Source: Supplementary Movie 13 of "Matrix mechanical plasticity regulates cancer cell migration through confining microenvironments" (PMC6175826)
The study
The authors embed human breast cancer cells in 3D hydrogels made of alginate and reconstituted basement membrane matrix. The gels have nanometre-scale pores and similar stiffness but differ in mechanical plasticity, i.e. how much deformation stays after a force is removed. They film the cells to test how plasticity and force-generating pathways bear on cell behaviour.

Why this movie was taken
It is one of a set of close-ups comparing vehicle and inhibitors in the high-plasticity gel. Here MDA-MB-231 cells stably expressing RFP-LifeAct (red, labels actin) are in high-plasticity gel with the Rac1 inhibitor NSC23766 (70 µM) and are stimulated with serum and EGF. Single panel: 3D view of a confocal stack spanning 40 µm, 10x objective. White lines are tracks of cell centroids made by software; full tracks are already drawn in the first frame. Grey lines are a grid. One frame every 20 min for 11 h; clock printed at lower right. Scale bar 30 µm.

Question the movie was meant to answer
How do cells in this gel move, if at all, over 11 h with Rac1 inhibited?

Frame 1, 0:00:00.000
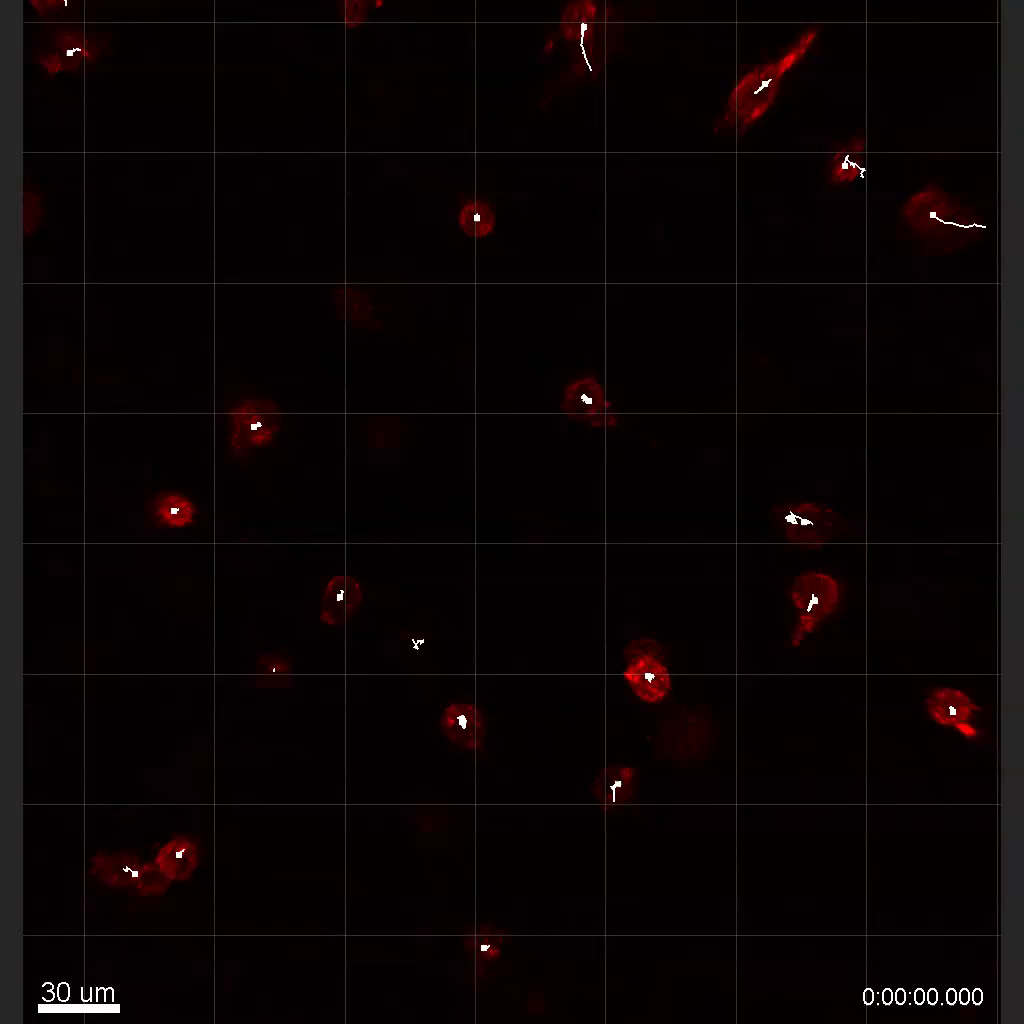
These MDA-MB-231 breast cancer cells are each enclosed in alginate and basement membrane matrix whose nanometre pores are far too small for a cell body to squeeze through. To move, a cell must digest the matrix or force it open, and in a high-plasticity gel an opening pushed by protrusions and contraction can persist. Serum and EGF supply the stimulus. Normally Rac1 helps turn such signals into protrusion by activating WAVE and Arp2/3, which build branched actin. NSC23766 blocks Rac1 activation by GEFs such as Tiam1 and Trio, so the experiment asks whether cells can still open a path without that input.

At the start most cells are rounded, about 15 µm across, with LifeAct marking actin in a rim at the cortex, as expected of confined cells. Protrusion is not absent, though: one cell is a spindle about 50 µm long with an actin-rich extension, another has a tapering process, and a third a short, bright actin stub. These may predate effective inhibition or need little Rac1; one frame cannot tell. The pre-drawn tracks already forecast little travel: most centroids stay within a few micrometres, and only a couple cover roughly 15–20 µm.

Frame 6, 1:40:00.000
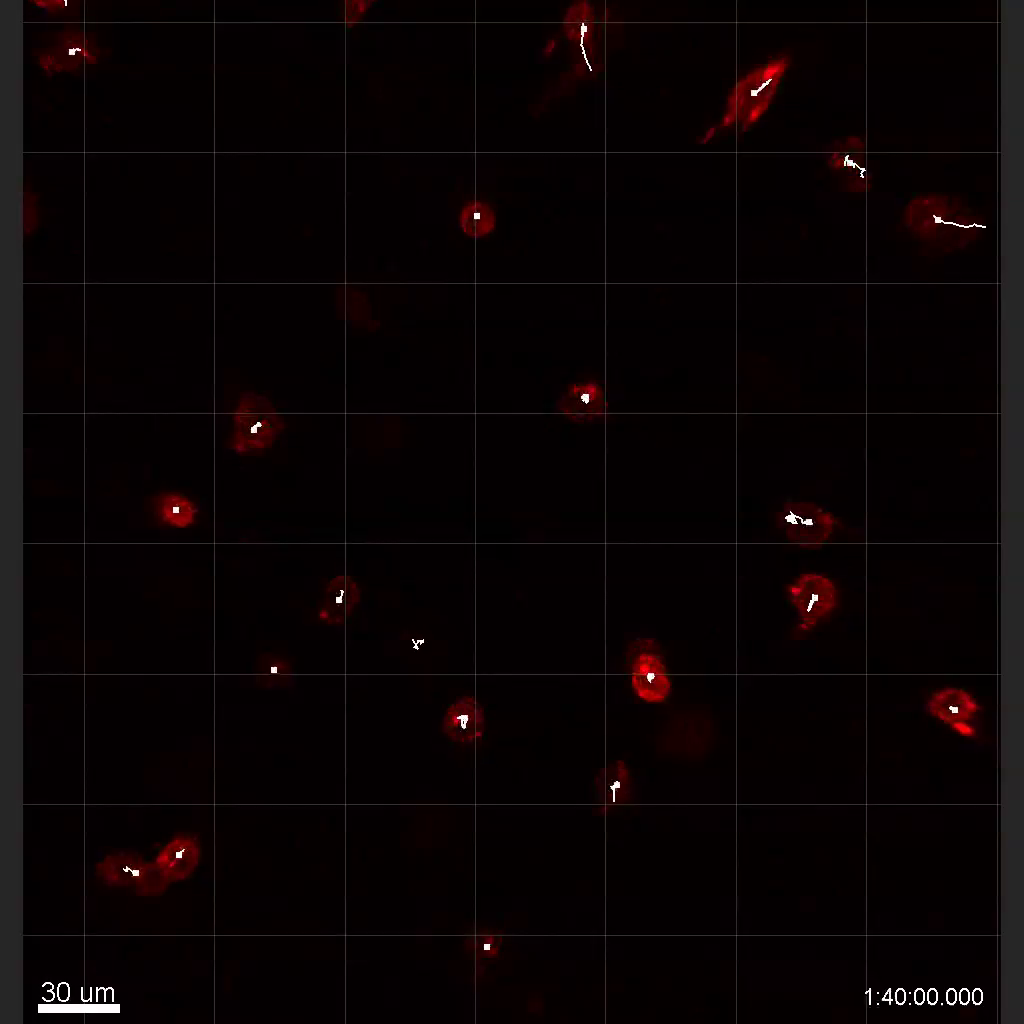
The cells keep remodelling actin and changing shape, but almost none of this activity becomes travel. The spindle cell pulls in its long leading extension, pushes it out again along the same line by about 1:20, then shortens it by roughly 15 µm, while a thin process lengthens at the opposite end. Its centroid shifts only about 5 µm, away from the shortened extension. That re-extension shows that protrusions are not all leftovers from before recording. It could come from formins, Cdc42 or residual Rac1 activity, and the shared line suggests, without proving it, that the gel keeps an opened path.

The cell with the tapering process withdraws most of it within 40 minutes and rounds up, with only a small point back by 1:40. Retraction probably reflects actomyosin contraction outlasting weak protrusion. The bright actin stub persists without drawing its cell forward. Among the rounded cells, cortical LifeAct patches shift while the bodies stay put, so they appear active but confined.

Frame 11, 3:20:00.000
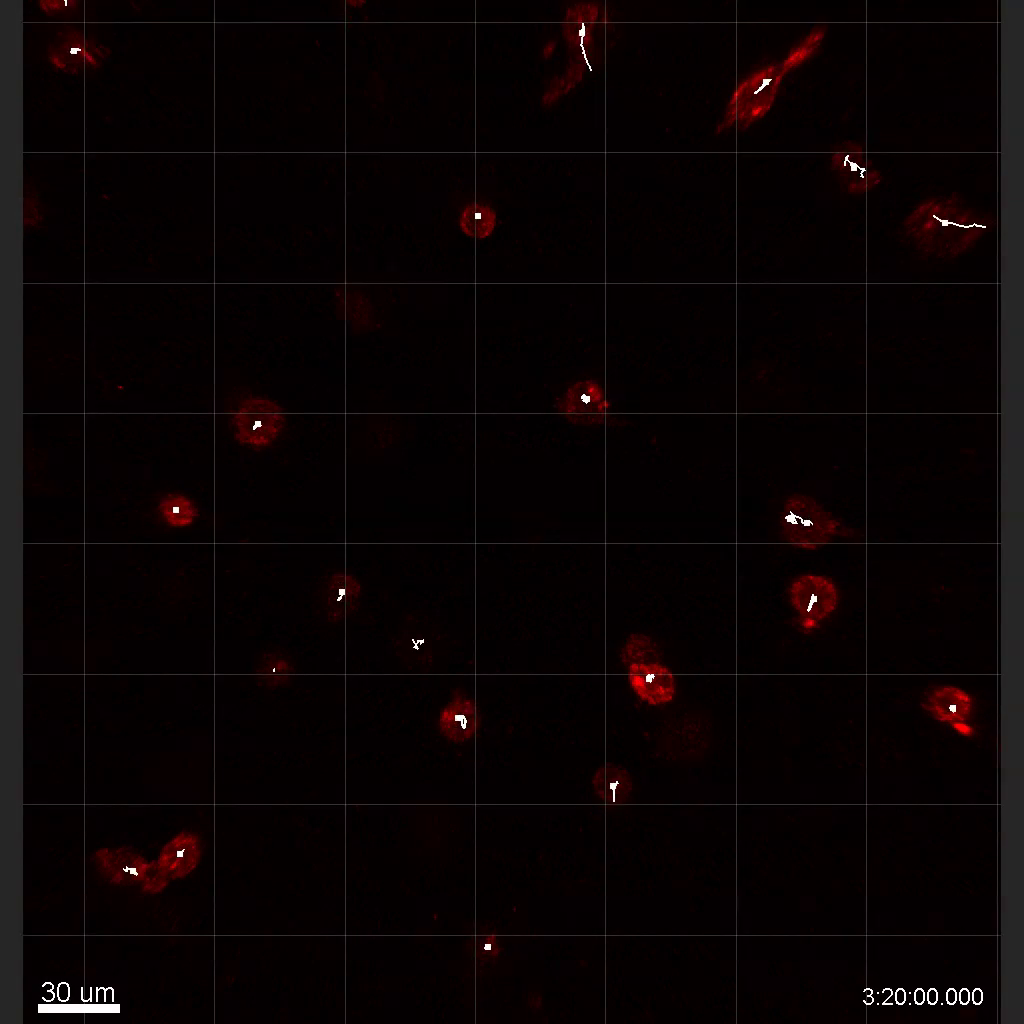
The cells keep repeating protrusion and retraction at the same sites, and the cycles largely cancel out. By 2:00 the spindle cell has regrown its leading extension along its old line. The extension shortens and brightens with LifeAct around 3:00, then lengthens again, ending about 15 µm beyond its 1:40 position. The opposite process draws in by several micrometres, and the centroid moves only about 6 µm toward the extension, roughly undoing its earlier backward shift. Pulling the rear in while the front extends suggests that front and rear are still coordinated, probably with myosin contracting the rear.

The round cell that gave up its tapering process in the first 40 minutes pushes one out again by 2:00, from the same side and in the same direction. It withdraws this one by 3:00, turning briefly angular, then forms a small actin-rich bud there by 3:20. Going back to the same place would fit a persistent channel in the plastic gel, though stable polarity could also explain it. Another, angular cell rounds up by 3:20, while the bright stub persists without moving its cell. Under the inhibitor, starting a protrusion thus seems less limiting than turning it into body advance; this movie alone leaves that a guess.

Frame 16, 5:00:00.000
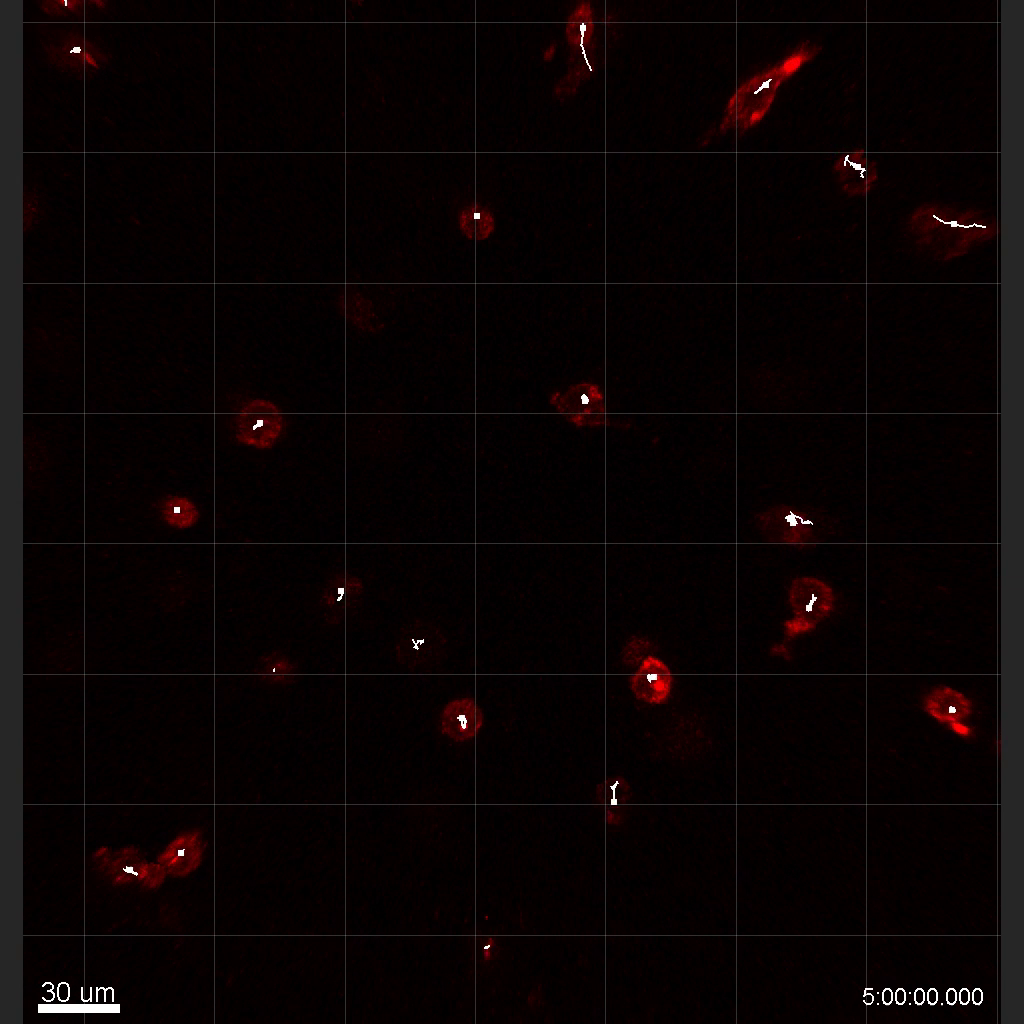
The clearest new activity is sustained protrusion without matching body advance. The rounded cell that had reduced its process to an actin-rich bud extends again from that side by 3:40 and keeps the process through 5:00. It reaches roughly 15 µm, with LifeAct concentrated near its base and an irregular end, yet the centroid shifts only about 4 µm and the body stays round. Moving the bulky body, probably including the nucleus, may need more pushing, adhesion or contractile force than this narrow process supplies. A second round cell puts out a thin process of about 10 µm at 3:40, draws it in by 4:40 and has it out again on the same side at 5:00, with its centroid fixed.

The neighbour of the first cell withdraws its process by 4:00, and its centroid moves about 5 µm the opposite way. Rear contraction could explain this, but the retraction itself also shifts the centroid. A cell at the field edge draws its long process back by about 13 µm between 3:40 and 4:20, also without advancing. The spindle cell shortens and brightens its leading extension around 4:00, regrows it, then shortens it again by 5:00, as its opposite process lengthens; net displacement is only 1–2 µm. The dense LifeAct probably reflects actin compacted during retraction. The bright stub still does not draw its cell forward.

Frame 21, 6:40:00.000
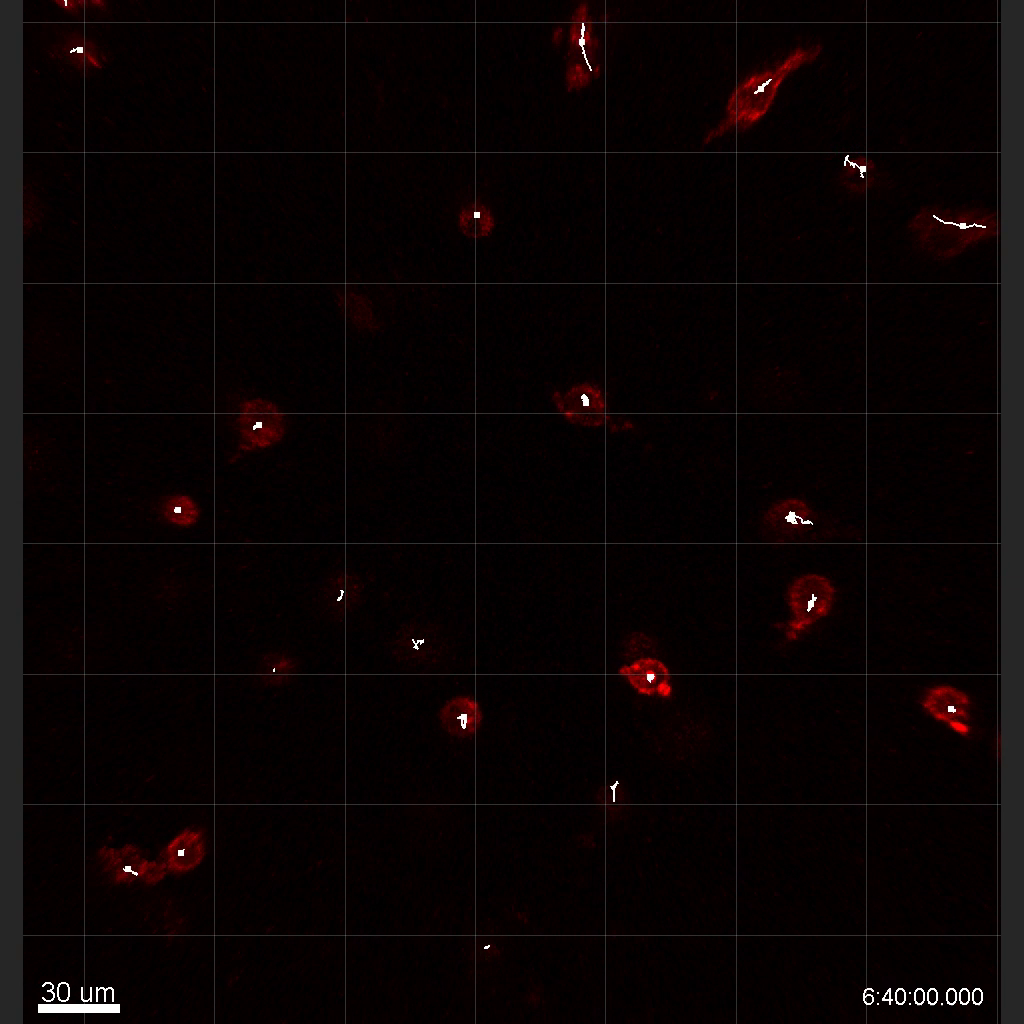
Protrusive activity spreads to more cells, and one cell starts to turn it into travel. A cell at the field edge, which only rocked back and forth for the first five hours, gathers the LifeAct of its shortened process into a broad, dense leading mass by 6:00. The cell now stretches over about 30 µm, its rear body narrows, and the centroid advances about 5 µm toward the mass. This could be the start of real translocation or partly actin redistribution, because the centroid follows LifeAct signal and the rear has not yet clearly moved.

Elsewhere bodies stay put. A previously rounded cell gathers LifeAct at one edge and then sends a thin process about 10 µm into the gel from that side. The round cell with the intermittent thin process keeps extending it along the same line, to about 10–15 µm at 6:20. Another concentrates its actin into a cortical bud by 6:00, with a pointed edge opposite by 6:40. None of these centroids moves much, so symmetry breaking still occurs with the inhibitor present, perhaps through formins, Cdc42 or residual Rac1.

The sturdier process that persisted earlier is nearly withdrawn by 6:20 and tapers out slightly again at the same site; its centroid slips back about 2 µm. The spindle cell contracts its bright extension around 6:20 and is regrowing it along the old line by 6:40, for a net shift of 2–3 µm.

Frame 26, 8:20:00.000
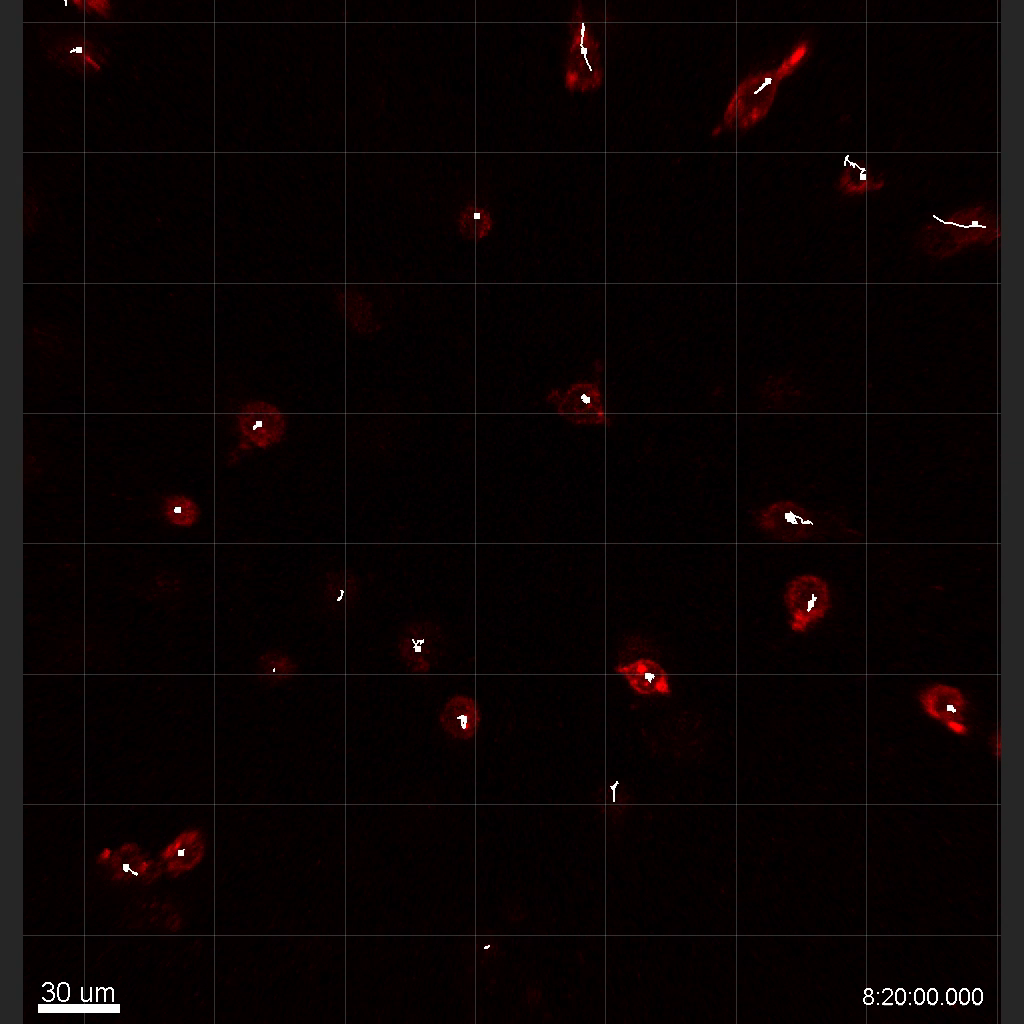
The cells still spend most of their actin activity on protrusions that collapse back. The round cell that has been reusing one site shows a full cycle: its process reaches roughly 15 µm by 7:20, shortens into a dense LifeAct mass by 7:40, and is a small bud by 8:20, while the body barely shifts. The order of extension, brightening and shortening supports actin compaction during contractile retraction. The round cell with the intermittent thin process lengthens it to about 20 µm at 8:00, its longest so far, then loses it within 20 minutes without drawing the body along. The cell that broke symmetry in the last interval draws its process in by 8:00 and has one out again on the same side at 8:20. Three round cells thus return to their own sites.

The cell with a cortical bud builds a second actin-rich patch on the opposite side and stays put. Two competing poles could cancel any net pull, though that is a guess.

Three elongated cells do better, their centroids shifting about 3–5 µm toward an actin-rich or extended end. In the field-edge cell with the dense leading mass, the front holds its place while the rear narrows and starts to follow. The spindle cell's rear tip also draws in, by up to 9 µm at 8:00, but a thin rear process is out again by 8:20, so real body advance there is doubtful.

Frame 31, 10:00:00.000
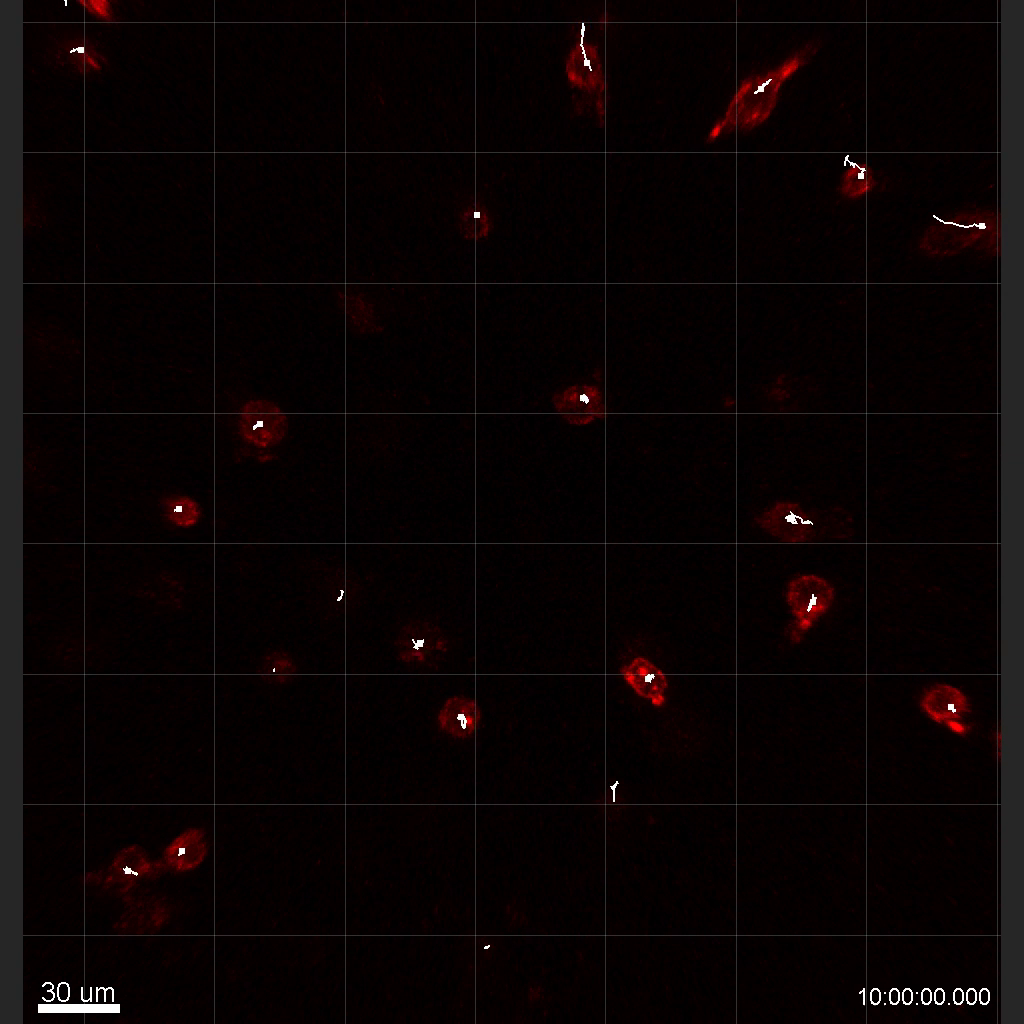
One cell now carries its body forward. The field-edge cell with the dense leading mass pulls its stretched rear in by about 13 µm between 8:20 and 10:00, and its cortical LifeAct ring closes up around the advanced centroid, with scattered actin beyond the front. The centroid itself shifts only about 4–5 µm. Because the rear edge moves, this is translocation and not just actin redistribution: a held front first, then rear retraction, probably driven by myosin. A second elongated cell also continues in its earlier direction by about 4 µm.

Other cells still build protrusions but stay in place. The round cell whose thin process vanished after 8:00 sends it out again by 9:00 along the same line. It reaches roughly 15–20 µm by 9:20–9:40, then is withdrawn and the cell rounds up by 10:00. Withdrawal within about 20 minutes suggests weak anchorage or contraction outpacing actin assembly. The cell with the sturdier process extends again at its old site by 9:40, while the cell with two actin poles keeps one bud and mostly loses its opposite point without moving.

The spindle cell lengthens both ends by 9:20. By 9:40 its front has shortened by about 10 µm and compacted, and by 10:00 its rear process is bright with LifeAct too. Its centroid ends about 4 µm behind its 8:20 position, so its earlier shift was not lasting advance. Persistent movement therefore remains possible under the inhibitor but is slow and uncommon, perhaps through residual Rac1 or other pathways.

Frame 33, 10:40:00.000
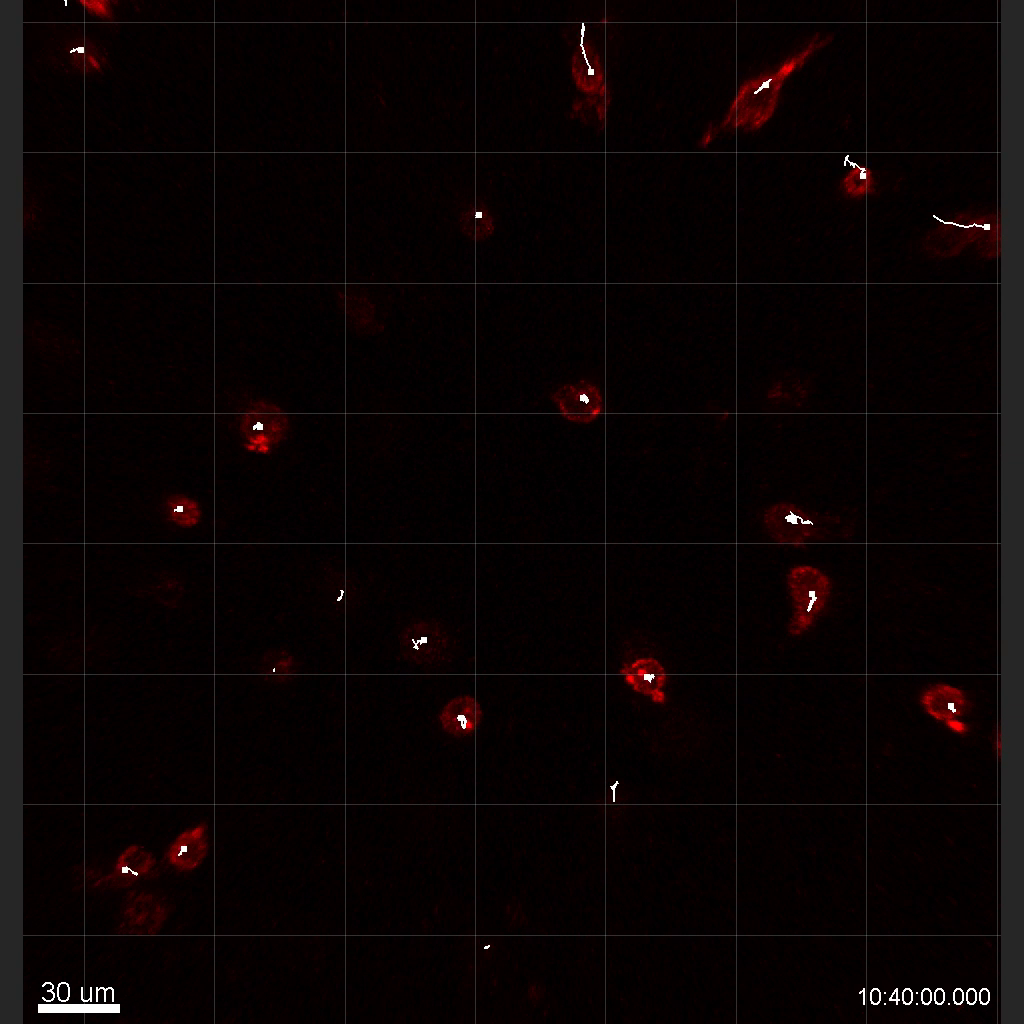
The cells continue to reorganise actin, with little body movement except in one. The field-edge cell that pulled in its rear keeps going, its centroid advancing about 4 µm in 40 minutes. Its rounded cortical ring now sits around the new position, with patchy LifeAct spread ahead of it. Rac1 inhibition as achieved here therefore leaves some persistent motion.

The cell with the sturdier process changes from a round body with a narrow, beaded process to a pear shape with a broad taper, yet its centroid shifts about 2–3 µm away from that process. The wider base could mean the body is bulging into a partly opened path, or the process is being reabsorbed; the backward shift favours reabsorption.

The spindle cell loses its bright rear tip by 10:20 and has a thin rear process again by 10:40, while its front extends by 5–8 µm along its old line. Stretching at both ends gives only 2–3 µm of net shift. The round cell with the thin process stays smooth and round, showing none. Another round cell gathers dense LifeAct at an edge close to, but not at, the site of its earlier process, so sites are not always reused. One more forms an actin-rich point, and the cell with two poles regains actin clumps opposite its bud; none of these moves.

